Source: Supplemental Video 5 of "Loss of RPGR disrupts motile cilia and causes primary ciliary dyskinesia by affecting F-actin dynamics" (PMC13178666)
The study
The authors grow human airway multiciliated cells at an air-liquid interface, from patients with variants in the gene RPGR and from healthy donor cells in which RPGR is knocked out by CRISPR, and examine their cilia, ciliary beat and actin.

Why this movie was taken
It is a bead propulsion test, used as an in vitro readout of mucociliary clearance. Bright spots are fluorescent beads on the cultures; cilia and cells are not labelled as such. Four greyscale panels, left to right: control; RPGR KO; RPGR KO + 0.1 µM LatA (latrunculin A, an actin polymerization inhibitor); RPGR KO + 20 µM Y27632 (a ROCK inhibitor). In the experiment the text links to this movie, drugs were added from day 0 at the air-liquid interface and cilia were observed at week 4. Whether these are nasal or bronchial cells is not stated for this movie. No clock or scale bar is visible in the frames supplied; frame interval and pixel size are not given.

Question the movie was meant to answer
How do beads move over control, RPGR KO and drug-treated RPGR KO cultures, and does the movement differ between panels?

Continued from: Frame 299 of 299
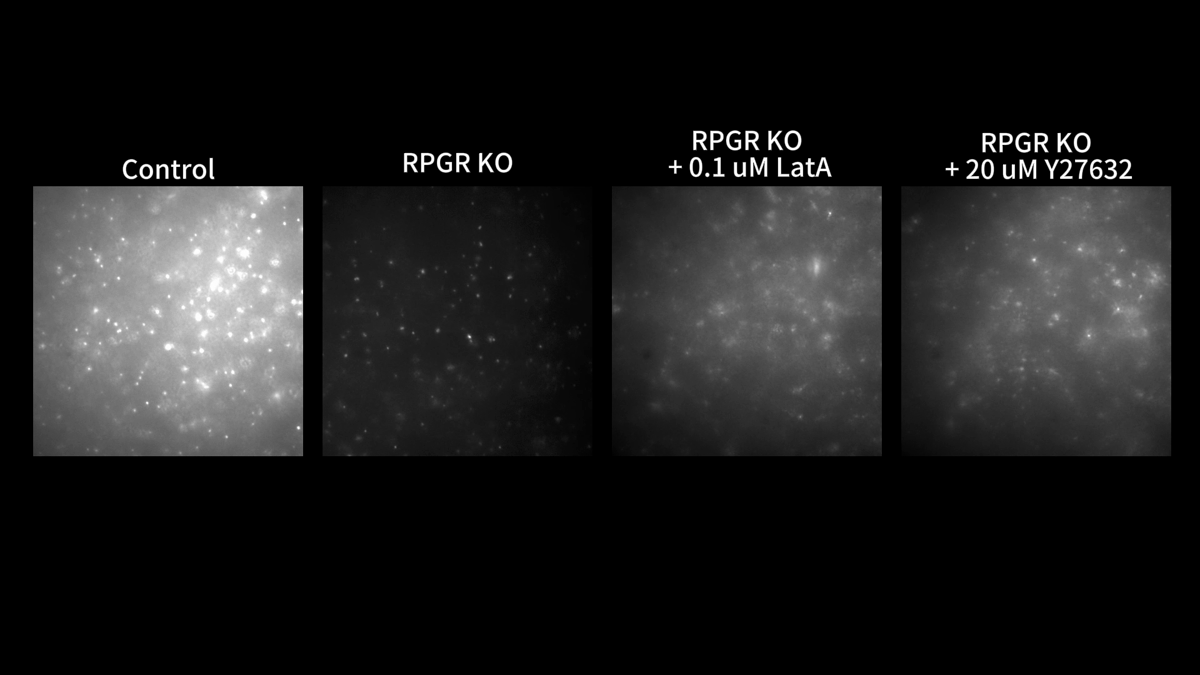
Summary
Airway multiciliated cells clear their surface by beating aligned cilia, and here the beads report the movement those cilia produce. Times are frame numbers; about every third frame repeats the one before, leaving some 200 distinct images. From frame 2 to 299 the control epithelium carries beads in a steady, curved stream, up to about twenty bead widths for beads that could be followed, past slower regions where some beads stay held. The RPGR KO culture shows no net transport: its beads keep their spacing throughout. Trapping in mucus or absent, weak or misaligned beating could explain this. With LatA and Y27632, some clusters stay anchored, but many beads creep slowly and with local order, at roughly a quarter of the control speed. Beads or patches also move back and forth, about once every six to seven distinct images, in control and with LatA. This rhythm is rare with Y27632 and not detected in the KO. It probably reflects ciliary beating, but the cilia were not seen and the true rate is unknown.

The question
The movie answers this for these fields. Median speed of long-tracked beads was about 0.25 pixels per distinct image in control, 0.07 with LatA, 0.05 with Y27632 and 0.02 in KO, the last being the measurement floor. About 93%, 61%, 50% and 2% of those beads moved faster than 0.05 pixels per image. The fastest control beads are lost soonest, so the contrast is probably understated. Both inhibitors therefore go with partial recovery of directed movement, not with return to control. Static beads beside moving ones argue against stage drift; passive flow of the surface fluid is not fully excluded. The study's other bead movie shows the same contrast between a streaming control and a still KO. One field per drug cannot establish a reproducible rescue.

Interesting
1. Both inhibitors restore direction more than speed. Fewer beating cells, weaker strokes or stickier mucus would each give slow, ordered drift. In the study's cilia movie of the same four conditions, clear rhythmic signal covers most of the control field, little of the KO field and an intermediate part with either drug, which favours patchy recovery of beating; contrast and focus also affect that measure. I am moderately sure of this. Imaging cilia and beads together, before and after washing off mucus, would test it.

2. The LatA culture rocks separate patches with different periods, roughly five to eight distinct images, while the Y27632 culture drifts almost as fast with little visible rocking. Different patch periods argue against vibration or whole-field focus change. Mucus coupling may differ between the drugs; confidence is low, and the apparent period could be aliased. High-speed imaging with a known frame rate, and with beating blocked, would settle it.

3. The control stream curves round a slower patch instead of running straight. In other human bronchial cultures, circular domains of ciliary beat orientation drive swirling flow (PMC5799192), so cilia here may follow a similar curved pattern. Confidence is moderate for the flow path and low for its cause. Mapping flow against basal-foot orientation would test it.

